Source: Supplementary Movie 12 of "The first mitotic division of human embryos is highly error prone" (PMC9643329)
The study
The authors film the first mitotic divisions of human embryos to study how chromosomes are segregated. Research embryos are imaged live with a fluorescent DNA label. Embryos from fertility treatment cannot be labelled, so they are followed by transmitted light in the clinic and their nuclei are examined instead.

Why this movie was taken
It is one of three example movies of treatment embryos (this one is embryo 53), recorded as part of routine patient care in an EmbryoScope time-lapse incubator. There is no fluorescent marker or added dye; the image is greyscale Hoffman modulation contrast, so chromosomes cannot be seen directly. Single panel, one embryo in one well (printed label: Well 12). Images were collected about every 10 min; the printed clock runs from 21.2 h to 40.0 h over 108 frames. The clock's zero point is not stated. No scale bar; the paper gives a human zygote as about 115 µm across.

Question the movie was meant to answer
What do the nuclei look like, in number and size, in the cells formed as this embryo divides?

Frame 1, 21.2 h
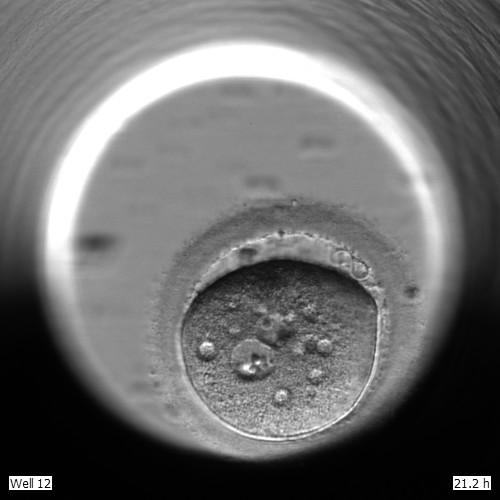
This is a human zygote in interphase, before its first mitosis, still holding the maternal and paternal genomes in separate pronuclei. One pronucleus, about 25 µm across, is sharply outlined near the cell centre, with dark-rimmed nucleolar precursor bodies toward one side; a brighter, raised body at its edge could be another of these or a cytoplasmic inclusion lying over it. A second pronucleus, just out of the focal plane, probably abuts it, visible as a blurred domain with a ring-like body. Two small rounded bodies between the zygote and its zona pellucida are probably the polar bodies, the products of female meiosis.

From other work, pronuclei replicate their DNA while migrating together, and chromatin and nucleoli often gather at their interface. Their envelopes then break down, a spindle forms around both genomes and the cell cleaves. Each daughter should rebuild one nucleus; chromosomes left behind can be enclosed separately, giving micronuclei or multiple nuclei. Nuclear number and size after cleavage is therefore the indirect readout of segregation here, since chromosomes are invisible without a label.

The cytoplasm is granular and uncleaved, with no furrow. It also contains several round inclusions, roughly 10 µm across, scattered away from the pronuclei. These may be vacuoles or other cytoplasmic inclusions; small extra nuclei cannot be excluded from one frame, and they could later be mistaken for micronuclei.

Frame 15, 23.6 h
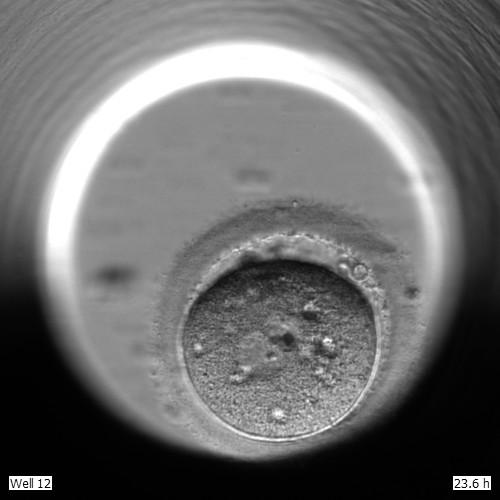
The zygote appears to be leaving interphase and entering its first mitosis. The second pronucleus came into clear view and lay directly against the first, confirming the suspected contact. Both kept their outlines until 23.5 h; by 23.6 h, a single 10-minute step later, those outlines have largely dissolved into a smooth, granule-poor patch with fewer distinct nucleolar bodies. This fast loss fits pronuclear envelope breakdown, probably driven by CDK1 phosphorylating lamins and pores, although a focus shift may contribute.

Before that, dark nucleolar bodies in the first pronucleus came to lie nearer its partner, consistent with the known gathering of chromatin and nucleoli at the interface. The cell outline also became rounder, possibly through rising cortical tension.

The bright body at the first pronucleus's edge separated from it as the two pronuclei settled together, so it is probably a cytoplasmic inclusion that had overlain it. Several inclusions persist as the envelopes fade, which favours vacuoles or similar over extra nuclei. No furrow has formed.

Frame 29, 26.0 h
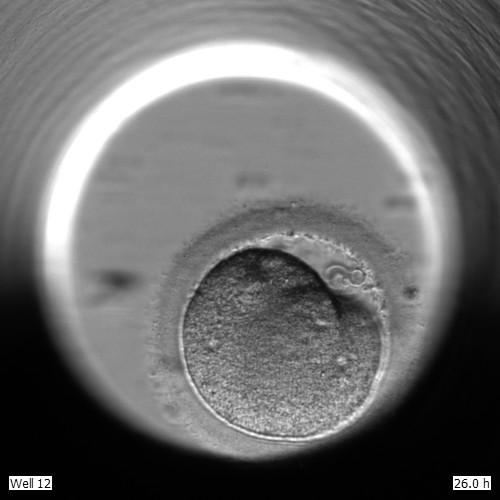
The zygote has gone through mitosis and begun cytokinesis. The pronuclear outlines and their smooth patch were gone by 23.8 h and the last dark remnants by about 24.3 h, and no nucleus reappeared, so envelope breakdown is now well supported over a focus shift. For more than an hour the cell stayed round and evenly granular, presumably while the hidden spindle assembled and aligned both genomes.

At 25.9 h the cortex nearest the polar bodies flattened, and by 26.0 h, about 2.3 h after the pronuclei faded, it had folded sharply inward beside them, while the opposite side stayed smooth. This one-sided furrow is probably driven by an actomyosin band that RhoA activates in response to anaphase spindle signals, so chromosome separation has probably begun; its accuracy cannot be judged. The polar bodies shifted as the cell surface beneath them withdrew.

Most inclusions faded or left focus, but at least two persisted while the pronuclei were gone, strengthening the case for vacuoles or similar over nuclei. No daughter nuclei are visible yet.

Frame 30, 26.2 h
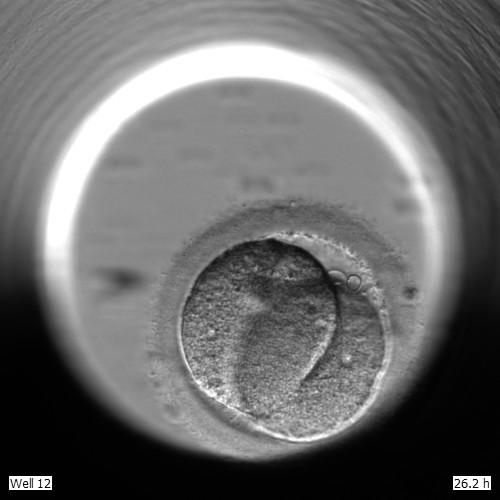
The zygote is partway through cytokinesis, and the furrow has advanced fast. In about 10 min the notch beside the polar bodies became a sharp curved boundary running more than halfway across the cell, presumably through continued actomyosin constriction and membrane addition. The boundary fades before reaching the far side, so separation of the daughters cannot be confirmed.

The cortex opposite, smooth earlier, has now flattened and pulled away from the zona, so contraction is no longer confined to one side. A second, blurred curved shadow crosses the larger portion from near the polar bodies toward that flattened region, and the cortex has a small peak at another point. This could be the same furrow curving out of focus, or a second furrow dividing the zygote into more than two cells. In other human zygotes, multi-way cleavage often accompanies multipolar spindles, but one frame cannot establish that here.

No nuclei have reformed visibly. Small bright inclusions persist on both sides of the sharp boundary.

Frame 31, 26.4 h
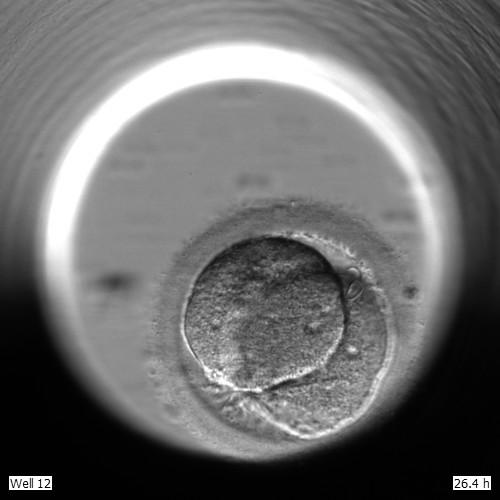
The zygote has nearly completed a cleavage, and at least two daughter cells are now outlined. The boundary that previously faded partway now runs from the polar bodies to the flattened cortex opposite, enclosing one rounded cell beside a crescent-shaped partner. The crescent probably continues beneath or above the round cell, so their volumes cannot be compared. Abscission is also unproven: a thin cytoplasmic bridge commonly outlasts furrow closure.

Where the boundary meets the flattened side, the surface has been thrown into fine radiating folds with a ragged margin. This is probably membrane buckling as the actomyosin ring tightens, and such ruffled regions can shed cytoplasmic fragments, though none has clearly separated.

The small cortical peak has smoothed away and the second curved shadow is fainter, with no sharp furrow developing along it. That weakens the case for a multi-way split, but a third cell out of focus remains possible. The polar bodies have shifted, one now lying in the cleft. Neither cell shows a nucleus; the small bright bodies still look like inclusions.

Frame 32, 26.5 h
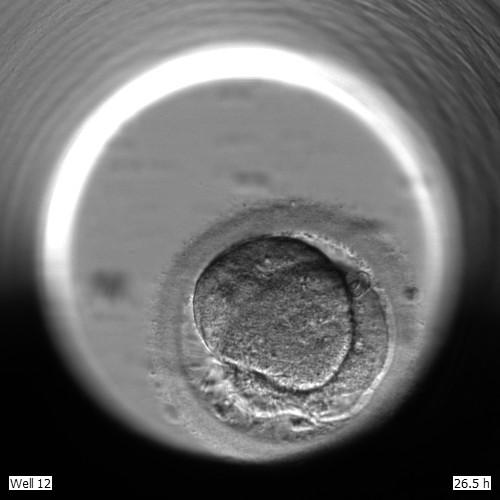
The zygote is still reshaping as cytokinesis ends, and its surface activity has intensified. The ruffling that was confined to the furrow's closing end has spread along the crescent's outer cortex. That cortex has drawn back from the zona, leaving irregular, bleb-like material in the gap. This probably reflects strong actomyosin contraction with membrane buckling or blebbing; some pieces may be cytoplasmic fragments, but none is clearly detached.

The enclosed profile has pulled inward on its outer flank and now bulges into the crescent, narrowing the visible part of that cell. Such rounding fits high cortical tension in newly dividing cells.

The second curved shadow has sharpened again, running from the cleft by the polar bodies across the profile, so I gave its fading too much weight. It may be the crescent's edge lying beneath, or a boundary between two overlapping cells, which would make three. The cell count, and thus any multi-way cleavage, stays open. No nuclei have visibly reformed.

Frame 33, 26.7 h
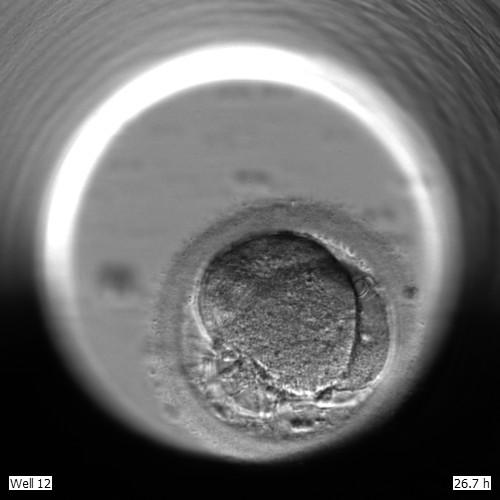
The dividing embryo's surface is still being reorganized, and the crescent-shaped cell has changed most. Its arm, which wrapped beneath the enclosed profile, has withdrawn or broken up. The smooth granular part now sits beside the polar bodies and ends at a sharp lower edge, with its small bright inclusion still inside. Where the arm lay, irregular, thin-walled pockets now press against the enclosed cell. These are probably large blebs or forming cytoplasmic fragments, driven by cortical contraction and local loss of membrane-cortex attachment. They could still be joined to a cell, so fragmentation is not proven.

The boundary between the two cells has straightened and fades at its lower end, where the enclosed profile's margin has become uneven. This suggests that tension and contact are still being rebalanced, though tilt of the cells could contribute. The profile's outer flank has also drawn further from the zona.

The second curved shadow persists but is broad and blurred, so a third cell remains possible. No nucleus has visibly reformed, and the pockets should not be read as nuclei.

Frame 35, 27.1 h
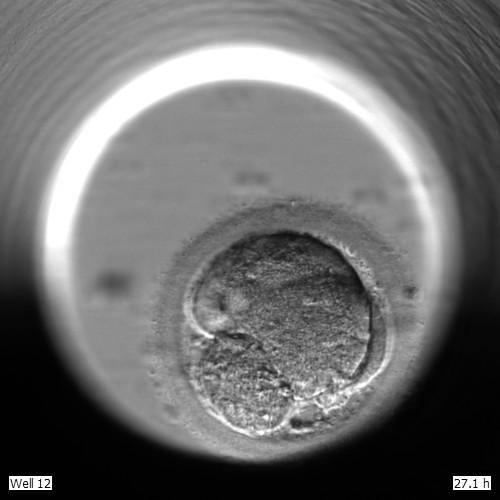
The embryo is settling out of its most violent reshaping, and a substantial cell body now occupies the site of the irregular pockets. Granular cytoplasm filled that region by 26.9 h, and by 27.1 h it had rounded into a lobe with a smooth outer edge and a sharp cleft against the large profile. This corrects my leaning toward forming fragments: the pockets were more likely blebs on, or the ruffled margin of, a living cell. Blebs typically refill or retract as cortical actin reassembles beneath the membrane.

Meanwhile, the crescent beside the polar bodies narrowed as the large profile spread toward it. Crescent and lobe may be parts of one daughter, with cytoplasm shifting beneath its sister, or two separate cells; rotation could contribute. The broad shadow persists, so the cell count remains open.

A pale patch with a dark mark appeared near the cleft in the large profile. It could be an early nucleus, an inclusion or cell overlap, but it lacks a clear envelope.

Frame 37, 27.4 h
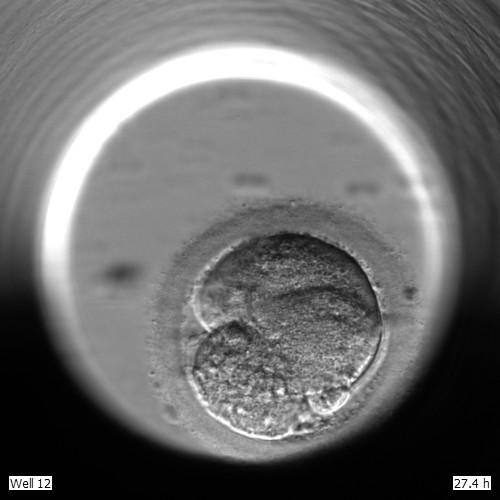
The embryo's cells are relaxing and spreading against one another as post-cleavage contraction subsides. The lobe widened and rounded along the zona, while the large profile's outer flank expanded and closed most of the gap beside it. This probably reflects falling cortical tension, with cell contact pushing or rotating cells past each other.

The lobe's boundary with the large profile stays sharp at the outer cleft but is now hard to follow deeper in, where the cytoplasm looks continuous. Meanwhile, the broad shadow sharpened into an arc that bends toward that cleft, behaving more like a cell edge than a passing shading effect. The lobe and the region beneath the arc may therefore be one cell, with a second above; three overlapping cells remain possible.

A small, clear-edged body has rounded up at the far end of the lobe, perhaps a polar body, bleb or fragment. The pale patch's dark mark has broken up without an envelope appearing, weakening the case for an early nucleus.

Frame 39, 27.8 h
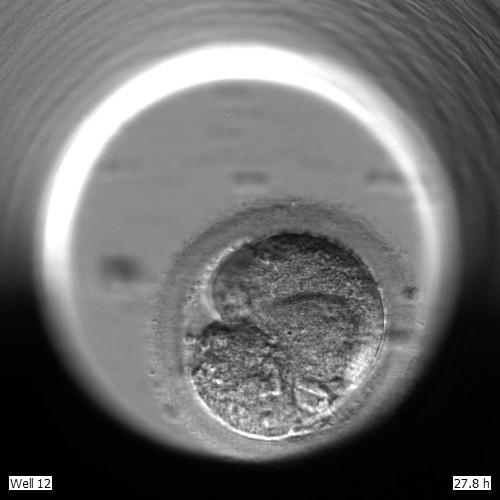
The daughter cells are still shifting against one another, so relaxation after cleavage is not yet steady. The large profile drew its flank beside the outer cleft inward, reopening a gap under the zona, while its opposite flank spread and filled much of the gap there. Renewed cortical contraction could push cytoplasm across the cell this way, but rolling or tilting within the zona would look similar.

At 27.6 h a fine boundary ran from the cleft deep between the lobe and the large profile, and part of it remains traceable. The lobe's coarse granularity also contrasts with the finer cytoplasm beside it. This weakens my suggestion that the lobe and the region beneath the arc are one cell. The arc persists, though shorter, so a third cell is still possible.

The small body at the lobe's far end has lost its round outline and become angular, probably squeezed or overlapped by its neighbours. No nuclear envelope is recognizable in any cell.

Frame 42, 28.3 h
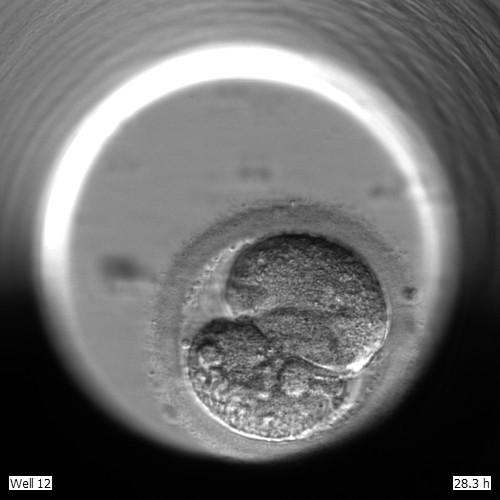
The daughter cells are rounding apart into two well-defined bodies, probably as cortical tension reshapes them and cytokinesis is completed or consolidated. At 27.9 h a new indentation appeared on the flank opposite the outer cleft. It deepened as a bright boundary extended inward, giving the large cell a smooth, convex edge against the lobe. The large cell also withdrew further from the zona beside the outer cleft, so it is becoming more compact. Abscission still cannot be seen.

The arc now meets the outer cleft and, with the newly exposed edge, bounds a lens-like region. Two overlapping cells would explain this simply, so I gave the granularity contrast too much weight against the lobe extending beneath the arc. A hidden third cell is less likely, but not excluded.

The angular body rounded up beside the boundary, and another rounded profile sharpened near the lobe's outer edge. The first is probably a polar body, bleb or fragment and the second an inclusion; neither shows convincing nucleoli, so no nucleus can be scored yet.

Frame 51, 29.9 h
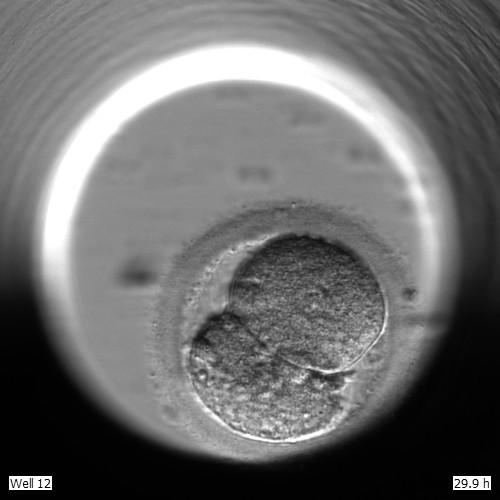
The embryo has settled into an apparent two-cell stage, with cortical activity subsiding and the daughters pressed together along a cleaner contact. The arc across the large daughter dropped toward the contact line and faded by 28.9 h, leaving its cytoplasm evenly granular and its outline round. By 29.9 h one boundary can be followed, faintly in its middle, between the outer cleft and the opposite flank. The sister's overlap with the large daughter has therefore probably shrunk by sliding or rolling, making a hidden third cell unlikely, though abscission remains unproven.

The sister's coarse, rounded relief smoothed gradually as well, probably because surface blebs and folds were reabsorbed. The rounded body at the boundary merged into this texture rather than separating, so a bleb or fold now fits better than my polar-body suggestion. Some ruffling persists at the flank opposite the outer cleft.

Between about 28.8 and 29.8 h a blurred, rounded body straddled the large daughter's edge beside the outer cleft, partly in the space under the zona. It is probably a polar body lying above or below the focal plane, and it shows that pale-and-dark marks seen there should not be read as a nucleus.

Small marks appeared near the large daughter's centre from about 29.4 h. They could be an early nucleus or inclusions, but neither cell shows an envelope, so nuclei cannot yet be counted.

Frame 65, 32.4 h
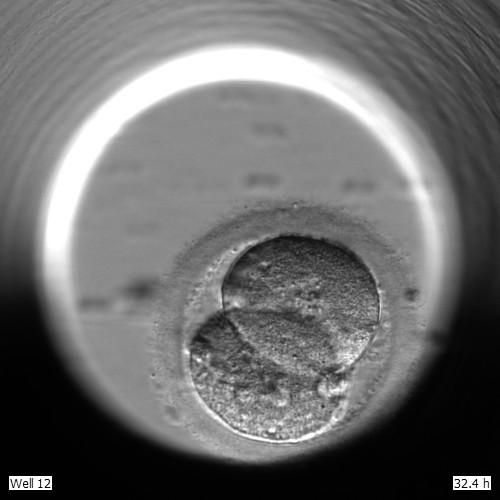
The two daughters are in a quiet interphase-like phase, slowly enlarging their overlap with no new furrow. An arc re-emerged across the large daughter from about 30.3 h and sharpened steadily, bounding with the lower contact line a lens-shaped region where the cells probably lie one over the other again. Cells relaxing and adhering through cadherins could settle together this way, though slight rolling would look similar. Two overlapping cells still explain it best, but the returned arc means a third is less securely excluded.

The small marks near the large daughter's centre became a persistent cluster of light and dark spots, roughly 25 µm across, about the size of one of the zygote's pronuclei. Its central position and hours-long persistence fit a nucleus with nucleolar bodies or several small nuclei together. Spots alone do not decide this: in a mononucleated two-cell embryo filmed the same way, each nucleus also shows as a pale patch with dark dots and only a faint outline. Clustered organelles or vacuoles remain possible too.

From about 30.5 to 31.2 h a faint pale ring, near 10 µm across, surrounded a dark dot inside the overlap. It could be a small nucleus of either cell or a chance grouping of granules, because the dot remained after the ring was lost. The sister otherwise shows no definable nucleus.

Ruffled material at the flank opposite the outer cleft gradually rounded into a vesicle-like body, probably a bleb or small fragment, though a polar body is possible.

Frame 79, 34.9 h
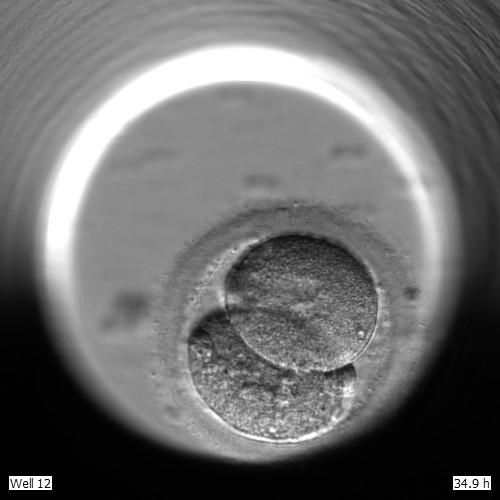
The two daughters are rounding up and may be preparing for their second mitosis. The large daughter's lower edge, grainy and broken at 32.4 h, sharpened until by 34.9 h it formed a nearly continuous circle. The arc now runs smoothly into the sister's outer cortex, so it is best read as the sister's edge behind or in front of the large cell. This strengthens the two-cell reading.

The large daughter's central cluster stayed about 25 µm wide and, from about 33.7 to 34.4 h, resolved into many separate small bright bodies in an upper and a lower group rather than one smooth disc. Several small nuclei would look like this, but so would nucleolar bodies or organelles in and around a single nucleus; no envelope settles it. At 34.5 h a ring-like mark roughly 10 µm across stood out in the lower group, and by 34.9 h only a smooth pale streak was left. Together with rounding, this loss within about 25 min probably marks nuclear envelope breakdown, though a focus shift could contribute.

The sister's shoulder smoothed as the vesicle-like body lost its separate outline, probably through bleb resorption or overlap. Around 34.2 h a few pale rounded bodies, roughly 10 µm across, became distinct in the sister's interior, and a speckled, partly outlined body persists near her outer cortex. These could be inclusions like the zygote's, or small nuclei.

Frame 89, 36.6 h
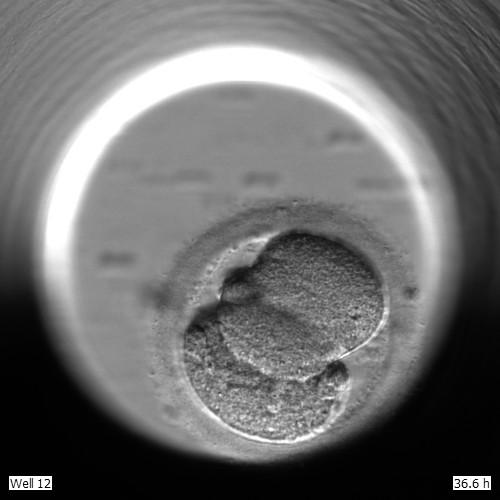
The large daughter has probably entered its second cytokinesis, while its sister lags. Its central pale streak was gone by 35.1 h and nothing nucleus-like returned, leaving a round, evenly granular cell for over an hour, just as in the zygote after its pronuclei faded. Then, between 36.5 and 36.6 h, its cortex folded inward beside the outer cleft and its opposite flank flattened into a straight edge. The lag of about 1.7 h is shorter than the zygote's 2.3 h, but the same sequence strengthens the reading of nuclear envelope breakdown near 34.9 h, followed by a hidden spindle and an anaphase-triggered actomyosin furrow. No boundary yet crosses the cell, so contraction or rolling remains possible.

A small rounded body now sits in the indentation, probably a polar body previously overlapping the cell, though a bleb is possible.

The sister kept a central group of marks, including two pale rounded bodies of about 10 µm under a dark upper edge, until 36.5 h; these then blurred within one 10-minute step, which could be nuclear breakdown or a tilt as her neighbour changed shape. The vesicle-like body on her shoulder became distinct again by 35.1 h, so overlap explains its earlier disappearance better than resorption.

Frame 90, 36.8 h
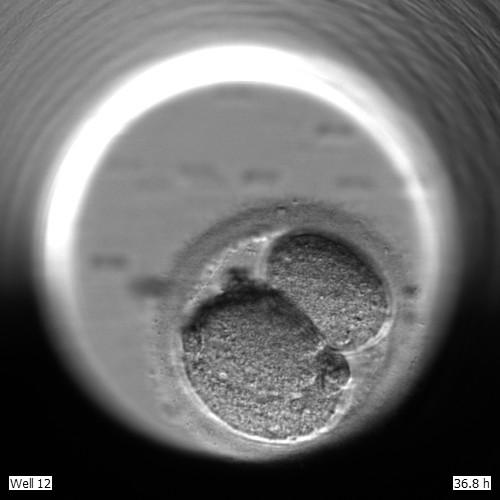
The large daughter has been sharply reshaped within about 10 min, most simply by a cleavage furrow crossing it. The indentation beside the outer cleft is now a deep notch, and a crisp boundary runs from it to the opposite flank, near where the arc lay. Beyond it lies an oval cell with a much smaller profile than the large daughter had, a loss that fits division into two, with actomyosin constriction completing the split as fast as in the zygote.

The second product would then lie over or under the sister, because the large daughter's lower edge has vanished and one large, evenly granular profile now covers both the overlap zone and the sister. Alternatively, the undivided large daughter may have contracted or rolled off its sister, exposing her edge. Three cells therefore seem likely but are not established.

The small body in the notch was displaced and blurred, while the vesicle-like body on the sister's shoulder persists. No nucleus has visibly reformed.

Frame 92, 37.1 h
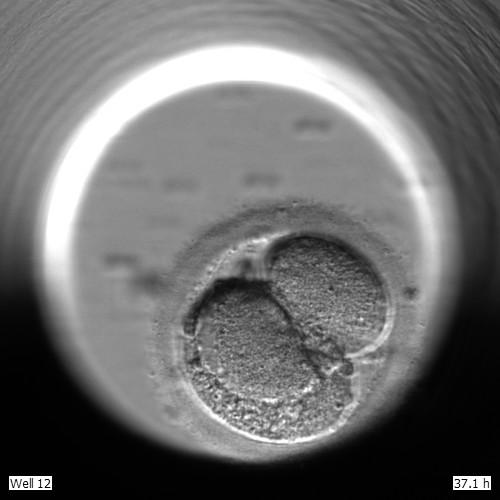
The large daughter has now almost certainly divided, giving an embryo of three cells. Its second product, which I suspected lay over or under the sister, has emerged as a finely granular oval: a faint lower margin appeared by 37.0 h and became a nearly continuous rim by 37.1 h. The two ovals have similar profiles and texture and lie against each other along a straight boundary, as expected of new sisters. The undivided cell forms the coarser crescent around the second oval, so contraction or rolling of an undivided large daughter is now unlikely.

The second oval probably became distinct as cortical tension rounded it up. Thin-walled folds now fill the far end of the new boundary and obscure the vesicle-like body there, leaving only a small rounded part in view. As in the first division, membrane buckling or blebbing where the furrow closes could explain the folds, though abscission is unproven.

The sister's coarse relief may reflect renewed cortical activity or compression, but it has no furrow. No nuclei have visibly reformed.

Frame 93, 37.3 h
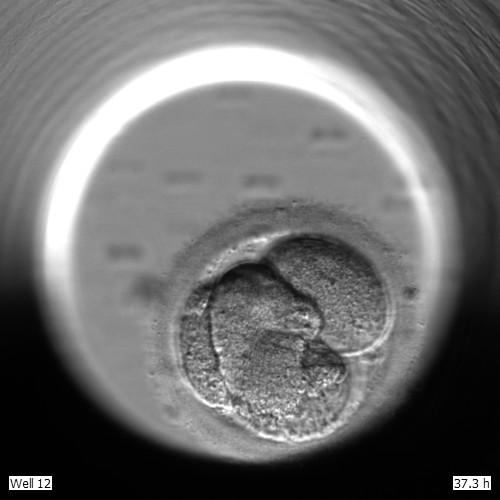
The undivided sister may now be starting its own cytokinesis, roughly 40 min after the large daughter. A sharp boundary runs down the flank of the second oval and reaches the sister's outer cortex, meeting it at a new shallow indentation. It separates a coarse strip under the zona from the rest of the cell, as an advancing actomyosin furrow would. If so, the blurring of the sister's central marks at 36.6 h is an uncertain marker of nuclear breakdown, since it precedes furrowing by only about 0.7 h, against 1.7 and 2.3 h in the previous two divisions.

The second oval has also been remodelled: its flattened top has become domed, its lower rim has vanished, and a bulge now indents the first oval. An arc crosses its interior from the folded region. This arc could be the edge of an overlapping cell or another furrow, so rolling or squeezing could explain much of the change.

Three cells remain the minimum; a fourth is possible. No nuclear envelope is recognizable.

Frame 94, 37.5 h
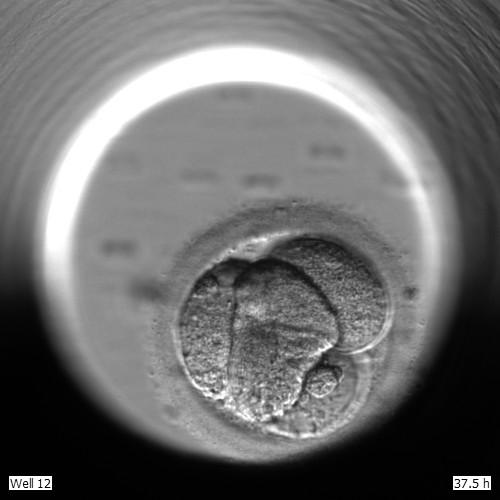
The sister's split has probably advanced, so a four-cell embryo now looks likely. The coarse strip under the zona has broadened into a smooth-flanked cell in about 10 min. Its boundary has straightened and now reaches from a clear notch at one surface to ruffled cortex at the other, as a nearly closed actomyosin furrow would. Widening could also come from cells sliding off one another, and abscission is unproven.

The central profile has domed and spread over the first oval, narrowing its visible part. The arc inside it has faded to a thin line, more like the edge of an overlapping cell than an advancing furrow, so this profile may contain the second oval and the sister's other product.

Its ragged margin has withdrawn near the cleft, exposing a paler lobe, perhaps a deeper cell or thin bleb, and a rounded body of about 15–20 µm. This is probably the vesicle-like body that the folds had hidden, and may be a polar body or fragment. No nuclei have visibly reformed.

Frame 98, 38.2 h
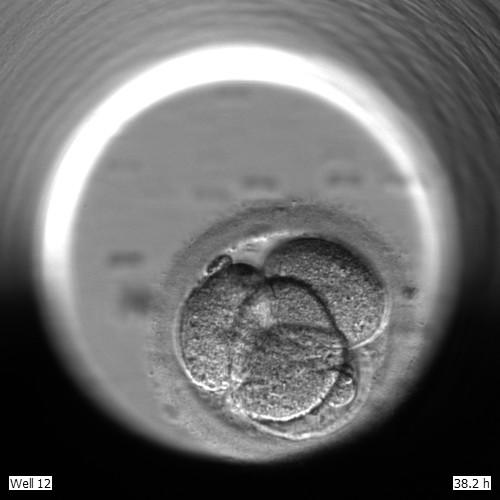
The embryo is relaxing from its second round of cleavage, and a four-cell arrangement is now the best reading. The sister's two products appear to have finished furrowing: the strip-like cell filled out into a smooth, rounded body, and the ragged central margin became a continuous convex rim by 37.9 h. As after the first cleavage, cortical actin probably reassembled beneath blebs and folds, smoothing the surface. Abscission remains unproven.

Their once-straight boundary bowed and faded by 38.2 h, probably because the cells are sliding over each other. The arc inside the central profile sharpened without a deepening notch, supporting an overlapping edge over another furrow; the profile probably contains two stacked cells.

The paler lobe near the cleft blended into the strip cell's shoulder. A small body emerged beside it, probably a polar body or fragment previously hidden. The other rounded body became partly covered by the expanding central rim.

A pale patch persists above the arc, but without an envelope or clear nucleoli it could be cell overlap, so no nuclei can yet be counted.

